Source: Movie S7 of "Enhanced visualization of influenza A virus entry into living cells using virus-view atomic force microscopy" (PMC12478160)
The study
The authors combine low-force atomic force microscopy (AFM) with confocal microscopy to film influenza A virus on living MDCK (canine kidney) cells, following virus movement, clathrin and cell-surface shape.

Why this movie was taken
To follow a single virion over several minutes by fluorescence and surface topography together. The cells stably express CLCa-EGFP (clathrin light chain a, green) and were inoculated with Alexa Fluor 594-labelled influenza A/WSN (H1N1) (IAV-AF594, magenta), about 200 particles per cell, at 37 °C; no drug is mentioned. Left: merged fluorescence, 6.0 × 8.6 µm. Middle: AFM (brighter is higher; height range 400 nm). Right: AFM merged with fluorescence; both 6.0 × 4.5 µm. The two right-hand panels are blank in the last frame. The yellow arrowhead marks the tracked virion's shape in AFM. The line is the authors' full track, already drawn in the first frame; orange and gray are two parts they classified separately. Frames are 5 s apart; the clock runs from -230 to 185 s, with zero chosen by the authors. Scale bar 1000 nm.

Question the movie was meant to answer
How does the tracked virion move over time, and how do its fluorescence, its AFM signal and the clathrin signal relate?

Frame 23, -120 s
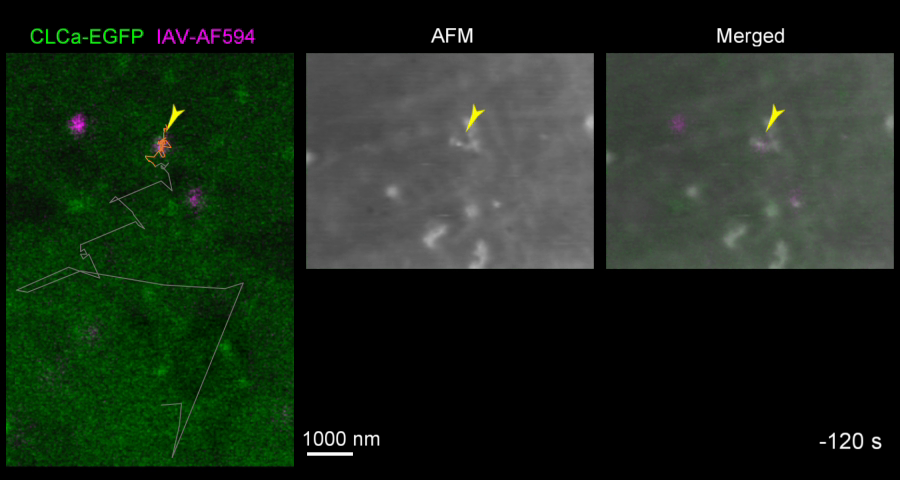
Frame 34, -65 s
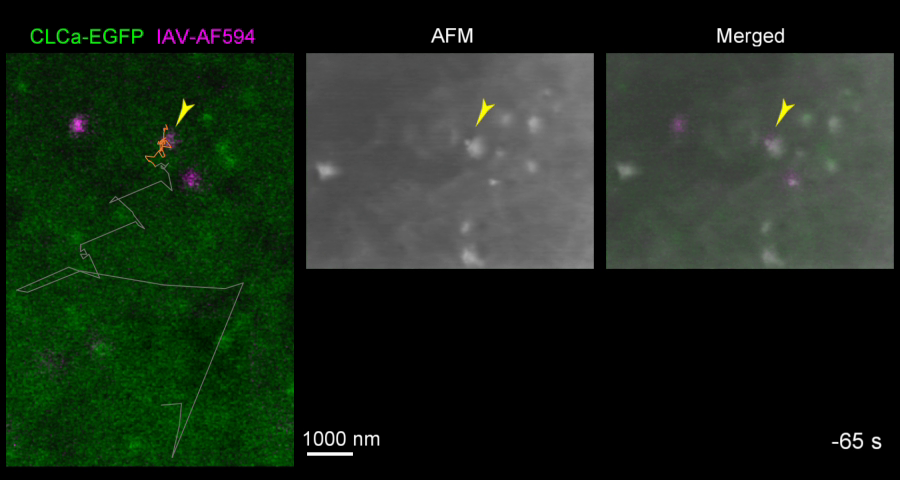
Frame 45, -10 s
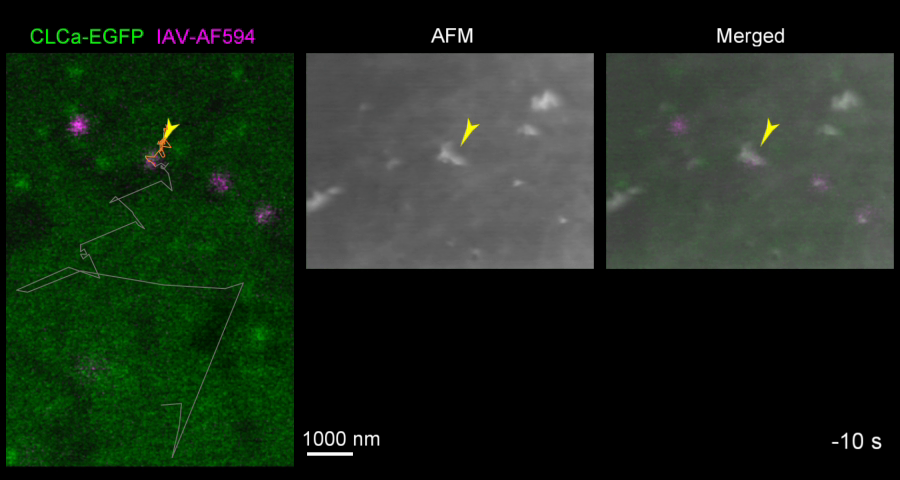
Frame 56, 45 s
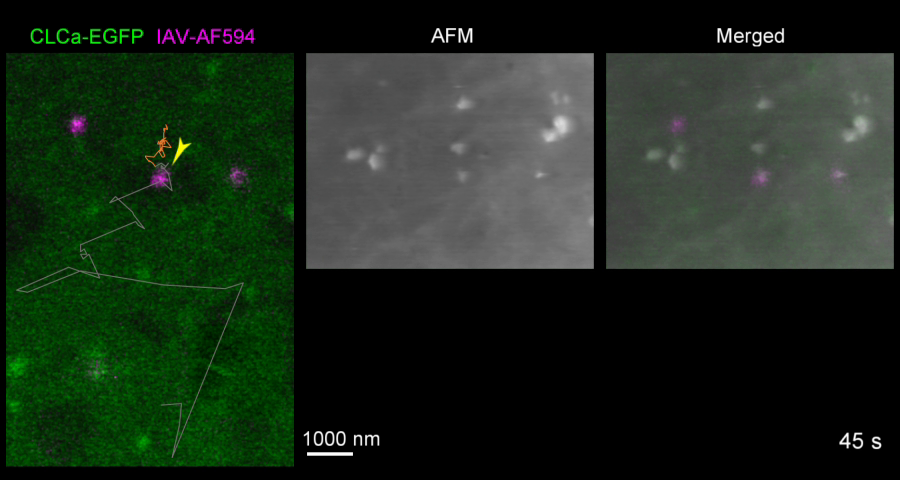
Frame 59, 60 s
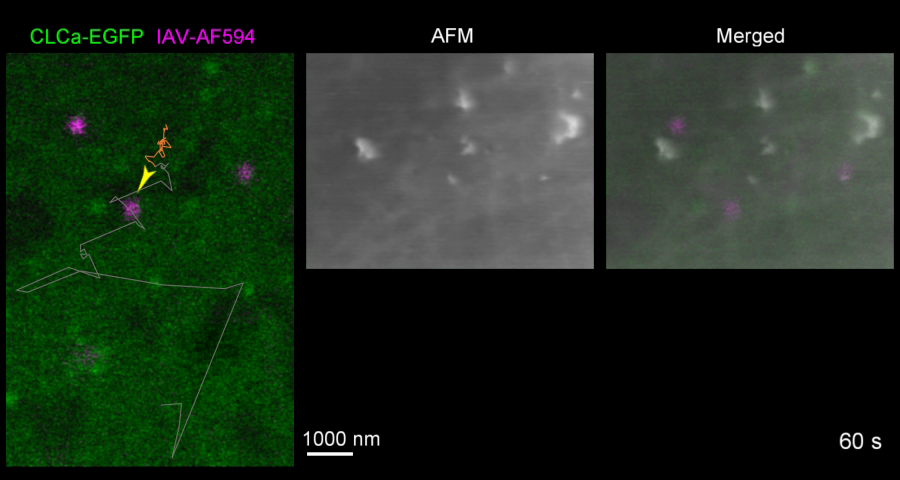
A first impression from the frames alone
The exposed neighbour moves mostly along the horizontal (probably fast-scan) axis while AFM runs, then is nearly immobile after AFM data stop. Seen: between -155 and -150 s its AF594 spot jumps about 0.8 µm almost purely along the horizontal. In the -150 s AFM scan a streaked bump still lies near the old place, with faint horizontal streaks reaching toward the new one. The bump is found at the new place afterwards. From about -30 s to 85 s it moves in the opposite sense, again mainly horizontally, by more than 1 µm. From about 85 s until 185 s, when no AFM image is shown, it stays within roughly its localisation error. Inference: the tip may help break haemagglutinin bonds and push loosely held virions, so part of the 'exposed' motion could be driven by the measurement. Against this, it still moved about 0.3 µm between 65 and 85 s, it had quieter periods during AFM, and tighter receptor binding with time would give the same arrest.

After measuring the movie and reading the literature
One virus jumped while the probe touched it
Once in 58 frame-to-frame steps a flu virus on a cell jumped 0.8 µm sideways just as the scanning probe was imaging it, so the probe may have knocked it that one time, but the rest of its motion shows no clear sign of being driven by the probe.

A virion loosely bound to a cell can wander by itself, by cutting and remaking receptor contacts, or be pushed by the instrument that images it. The first reader suspected pushing, because a neighbouring virion seemed to move along the AFM's horizontal axis and to stop when AFM ended.

One jump, 1 of 58 steps under AFM, is real. Between -155 and -150 s the fluorescent spot moves 786 nm left and 46 nm vertically, while an immobile virion has steps of about 10 nm. In that frame's AFM scan the bump at the old place is cut off within one row, and a weak bump further left occupies only the rows just above, with a streak at the boundary. The edge is the sharpest in this track. The virion appears to have moved while the tip was crossing it. The bump fills about 4-6% of the rows, so coincidence is unlikely but possible for one event examined after the fact.

Tests that would generalise it failed. Of six AFM-on steps over 250 nm, only this one shows a split bump, and two of the others could not be tested properly. Steps over 400 nm occur in 2 of 198 AFM-on and 0 of 82 AFM-off steps, which does not separate the conditions. A sharp edge without displacement exists in frame 48. Slow-scan direction could not be recovered.

The wider claim does not hold for this virion. Without the jump, x and y steps under AFM differ little (ratio 1.31, p = 0.27), and an x bias persists with panels blank. AFM images end at 60 s, but it moves another 0.33 µm before stalling, and it had a slow spell with AFM running. A second virion does lose an x bias when panels go blank, on few steps at the image edge. In S3 the same virions have equal largest steps with and without AFM. Horizontal motion is also a poor signature of pushing.

The authors found no average AFM effect for 14 virions, and a virion filmed twice without AFM also fluctuates. That does not exclude rare knocks. Scanning-induced bond rupture is known for streptavidin-biotin, and deliberate pushing of viruses is established. I judge a tip knock about 50% likely for this event, with its cause untested, and the rest ordinary heterogeneous mobility. Raw line time-stamps and a count of split bumps would decide it.

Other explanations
1. Spontaneous jump that happened during the tip's crossing: about 45%. For: 545 nm in S5 (AFM on), 320 nm in S3 with AFM off; in SI Fig. S5, confocal only, single steps look about 300 nm long by eye. Against: 4-6% chance timing; 786 nm is the largest of 198 AFM-on steps in the surface virions counted.
2. Identity switch: about 3%. Against: spot intensity 64 before, 70 after; one spot and one bump before and after.
3. Stage drift or splicing: under 1%; the static virion does not move.
4. Membrane flow for the rightward run: not excluded. A second virion also drifts right for part of it; x-step correlation only 0.34 over 31 steps, and the static virion stays put.
5. Arrest caused by AFM stopping: about 10-15%. For: the second virion also loses its x bias with panels blank. Against: 0.33 µm more movement with panels blank, slow spells with AFM on. Blank panels do not prove the tip was withdrawn. Tighter binding, receptor density or clathrin capture would also arrest it; clathrin at this virion was not measured.
6. AFM feedback parachuting can make the streak, and perhaps the cut edge, but not the 0.8 µm fluorescence jump.

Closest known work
Nearest: PMC7496922 (opened, passages): HS-AFM scanning dissociates streptavidin from biotin; depends on line rate; lateral force suspected; tails along the fast axis at high set-point are called parachuting. Same: scanning breaks bonds. Differs: proteins on DNA origami. Left as new: one possible instance on a virion on a living cell, with simultaneous fluorescence showing where the particle went.
PMC13031453 (opened, passages): review of deliberate lateral pushing of virus particles. Differs: intentional, on solid surfaces.
PMC3045926 (opened, passages): collision model; with dense lines nanoparticles move perpendicular to the fast axis. Argues against horizontal motion as a tip signature.
PMC12478160 (source, opened): no average AFM effect on diffusion.
PMC10077026 (opened, passages): HS-AFM review on low invasiveness.
PMC10214370 (not opened; search opening only): influenza motility depends on receptor density, relevant to the natural rival.

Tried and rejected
Whole-track horizontal bias: vanishes without the one jump. AFM-on/off in S3: equal largest steps, 320/193 nm off and 319/217 nm on. Pooled S2/S3/S5 steps lean to y, not x (0.70, p = 0.08; 0.67, p = 0.05), but S2-b is contaminated in both, so these p values are approximate. S4 leans to x (2.34, p = 0.02), but its streaky bump biases x. Counting steps over 250 and 400 nm with AFM on and off: no separation. Bump-edge sharpness at other large steps: no second case, two of five not valid. Collective flow: weak correlation. Slow-scan direction from AFM/confocal lag: inconsistent. Separating S2-a and S2-b: failed twice. Frame 48: sharp edge without large displacement. First detection masked the static virion, corrected in a check.

